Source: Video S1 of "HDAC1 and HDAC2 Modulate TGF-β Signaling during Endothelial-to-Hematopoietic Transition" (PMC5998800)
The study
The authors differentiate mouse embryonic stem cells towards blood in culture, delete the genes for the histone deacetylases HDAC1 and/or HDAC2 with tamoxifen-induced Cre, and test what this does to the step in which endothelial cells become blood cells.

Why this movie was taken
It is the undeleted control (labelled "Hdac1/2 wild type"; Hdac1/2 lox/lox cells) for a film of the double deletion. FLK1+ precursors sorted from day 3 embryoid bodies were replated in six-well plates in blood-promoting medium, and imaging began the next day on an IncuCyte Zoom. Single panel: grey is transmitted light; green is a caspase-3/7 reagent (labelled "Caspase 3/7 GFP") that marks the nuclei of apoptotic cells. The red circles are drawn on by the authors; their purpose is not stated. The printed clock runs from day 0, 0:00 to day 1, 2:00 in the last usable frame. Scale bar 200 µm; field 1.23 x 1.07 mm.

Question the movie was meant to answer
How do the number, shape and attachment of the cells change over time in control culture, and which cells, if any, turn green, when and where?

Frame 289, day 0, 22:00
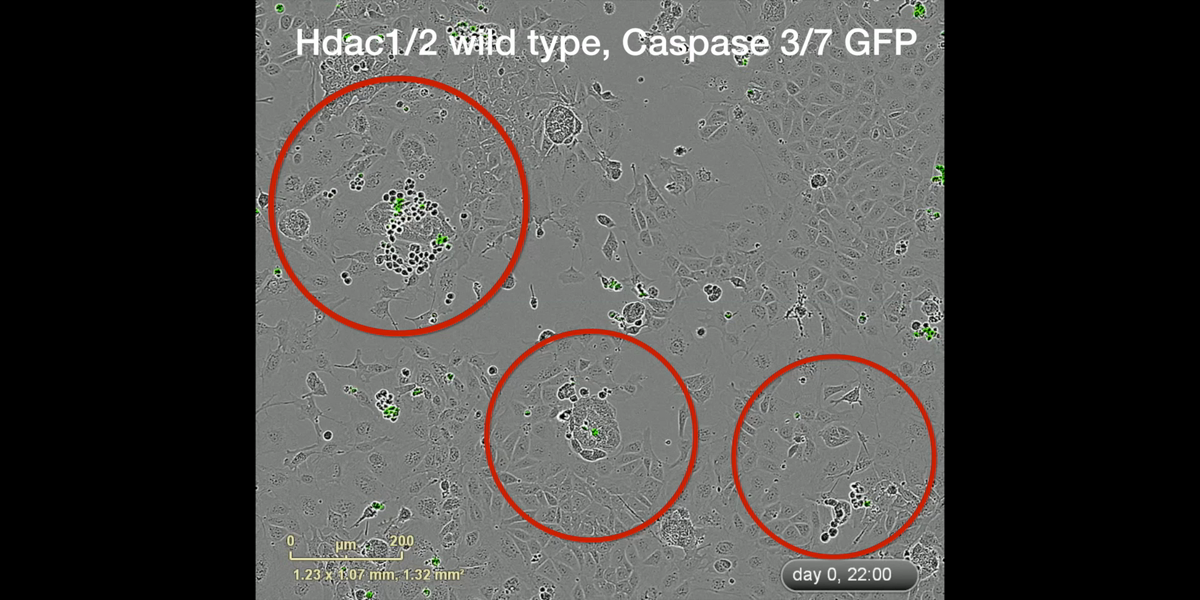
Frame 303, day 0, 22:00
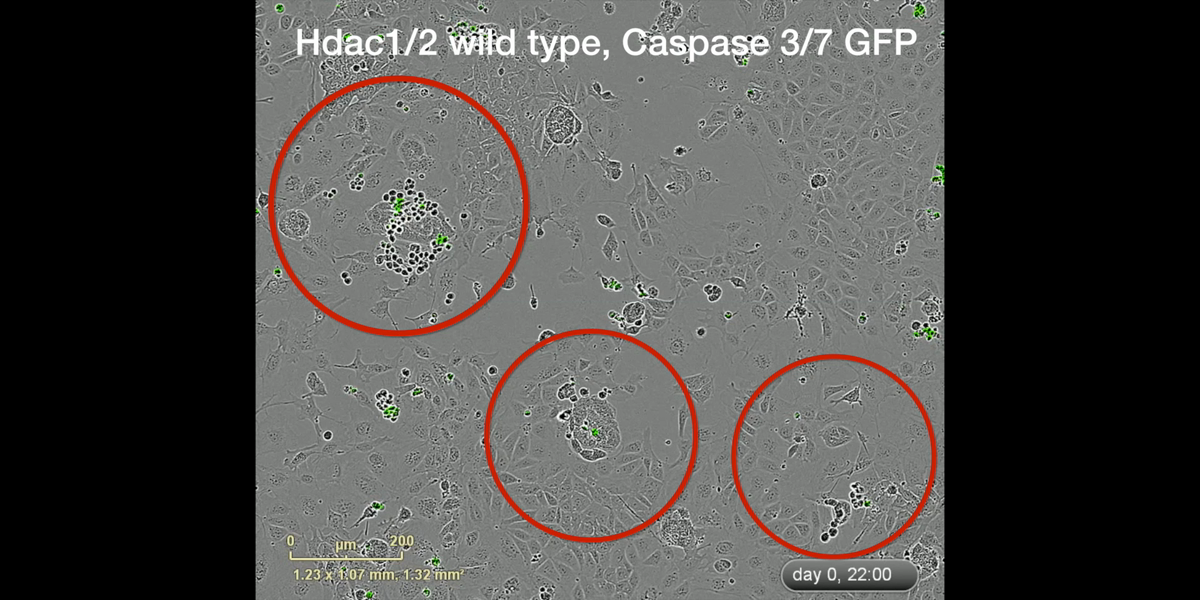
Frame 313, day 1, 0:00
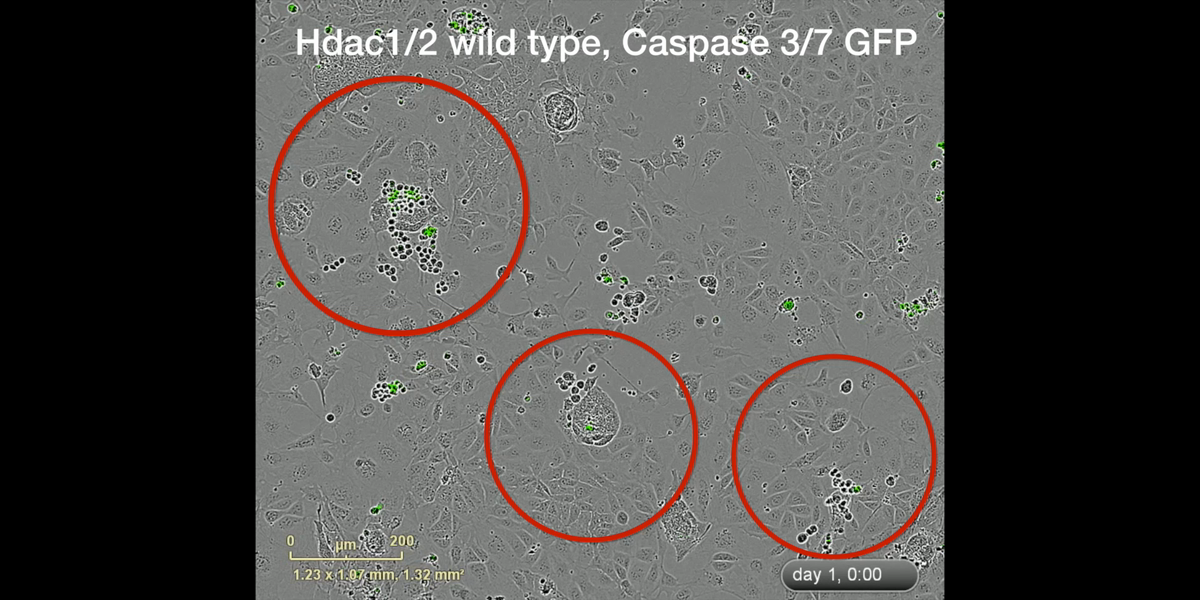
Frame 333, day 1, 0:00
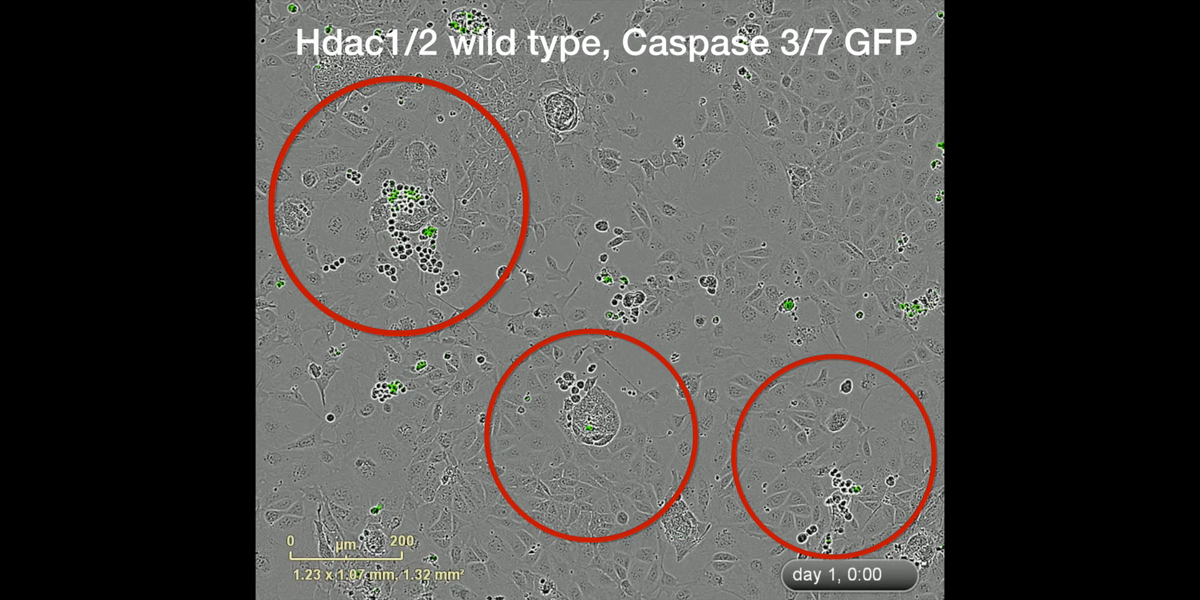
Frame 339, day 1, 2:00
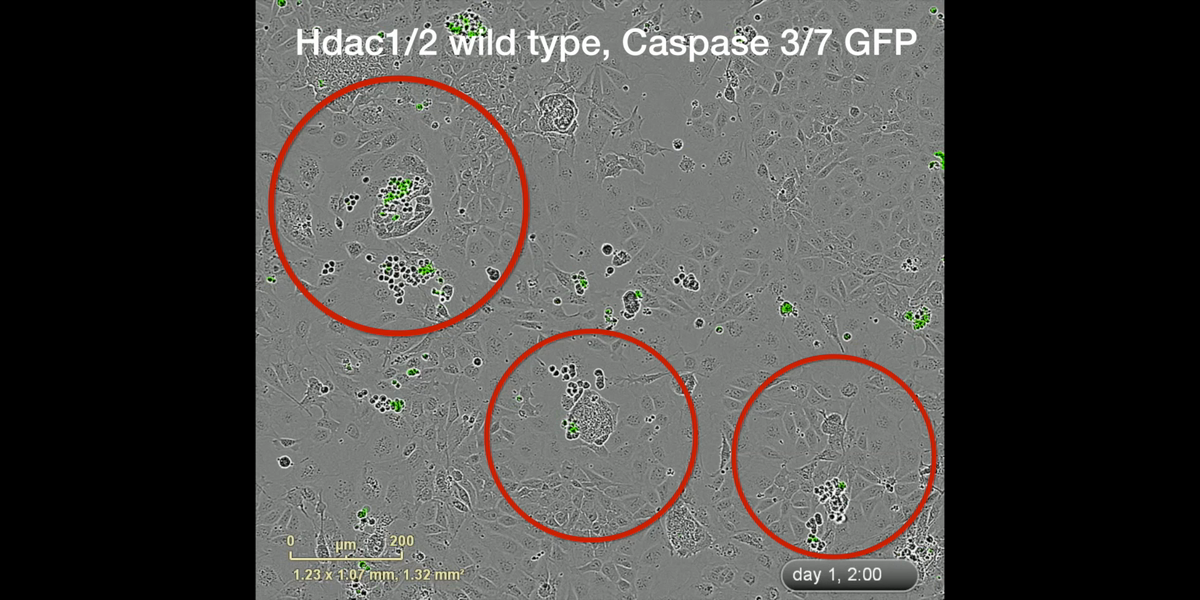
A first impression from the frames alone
Late split leaves a denser caspase-positive knot on a contracting adherent patch while a mostly negative raft separates. Seen: at day 1, 0:00 positive cells crowd the upper edge over the flat patch while the lower clusters are almost all negative. At day 1, 2:00 the patch has thickened into a sharply bordered body carrying strong signal. About 40 round cells form a separate raft below, mostly negative but with one positive knot. Inference: intact cells may leave while dying cells are retained, for example by engulfment or stickiness to the adherent cells. Contraction of the patch could also expel the looser cells mechanically. Sorting of living from dying cells at release is not explained by the background.

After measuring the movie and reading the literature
Clump separates; sorting of dying cells not shown
In one control colony a clump of about 40 round blood-like cells moves away from an adherent patch between two images two hours apart, but dying cells are found on both sides and already differed beforehand, so this single event does not show that living cells are sorted from dying ones.

The test this claim needs, following single cells through many splits, cannot be run: the file has 15 distinct images 2 h apart, and one split with a caspase channel among the five movies.

In this control culture, flat endothelial-like cells give rise to round blood-like cells. Between day 1, 0:00 and 1, 2:00 a raft of about 40 round cells comes to lie about 36 um from a sharply bordered adherent patch. That is seen. The first reader suggested that the patch retains dying cells while intact ones leave, or that its contraction expels loose ones.

An excess of caspase-positive cells on the patch is present, but was there before the split: 9 of 43 detected objects against 2 of 38, then 12 of 48 against 6 of 41. Counting only round cells by eye, it is 9 of 31 against 2 of 38, then 12 of 30 against 6 of 38. Asymmetry did not grow at the split. By green area the answer depends on one knot. If the knot at the patch's edge belongs to the lower group, the patch's share of signal goes from 0.67 to 0.67, or 0.71 without stray cells; at higher thresholds it rises by up to 0.11. If it belongs to the patch, the share falls from 0.99 to 0.67, because a similar knot is later in the raft (identity inferred).

Some measurements favour retention. Without strays, signal rose more on the patch (1.77-fold) than in the raft (1.47-fold), and in the middle circle a green knot stays with a sharp body in four of four images. But signal also rose 1.41-fold elsewhere, and in the last image about 4 of 25 green components lie on or against such a body by eye, with two ambiguous cases, while others sit in rafts without one. Contraction is weak: about 6% area loss across the split, by hand outline.

The paper's Figure 3E prints this colony just before the split. Its text mentions floating cells and a constant level of positive cells; Figures S4 and S5 do not separate floating from adherent cells. Nearest outside work concerns contraction of single emerging cells in zebrafish (PMC6105311) and corpse engulfment by endothelial cells generally (PMC5712531).

I conclude that a loose raft shifted while death built up locally (70%). Retention (15%) is untested: signal on the patch cannot be told from signal inside it, and what made the raft move is unknown. This holds for one colony only.

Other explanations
Probabilities are exclusive with the 70% above. 1. The patch retains dying cells by stickiness or engulfment (15%). For: persistent excess on this patch; two green spots over its body; a green knot stays with the middle-circle body in 4 of 4 images; endothelial cells can engulf corpses in general (PMC5712531). Against: excess older than the split; edge knot leaves with the raft; no change in cell-count asymmetry towards sorting; transmitted light cannot show inside from above. 2. Contraction of the patch pushes off looser cells (5%). For: border sharpens, body thickens. Against: about 6% area loss across the split; raft already beyond the border. 3. Cells on the patch died there at higher rate because of age or crowding, without retention (8%). For: green grows at long-lasting sites from 10-16 h. Cannot be separated from rival 1 without tracking. 4. Stage drift, display or another cause (2%).

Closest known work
PMC5998800 (source, opened): nearest; same colony printed before the split, no count of which side positive cells end on. PMC6105311 (opened, passages): zebrafish aorta; single emerging cells leave by actomyosin contraction with possible pushing by neighbours; not rafts, no sorting; released cells may burst when blood flow is absent. PMC5712531 (opened, passages): review; endothelial cells among non-professional phagocytes of apoptotic cells; no release event. PMC11136496 (opening of abstract only): two modes of emergence in zebrafish. What is left as new: only the undescribed post-split image of one colony. Seven searches found no paper on sorting at release; this is a limited search.

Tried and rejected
Two registration windows gave low, inconsistent correlations and were not used. Cell detection picks up texture inside the patch (overlay), so both raw and by-eye corrected counts are given. An earlier statement that both sides brightened equally holds only with stray cells counted in the lower side and at threshold 25; it is withdrawn. Two scripts failed. Single-cell tracking is impossible at 2 h spacing.

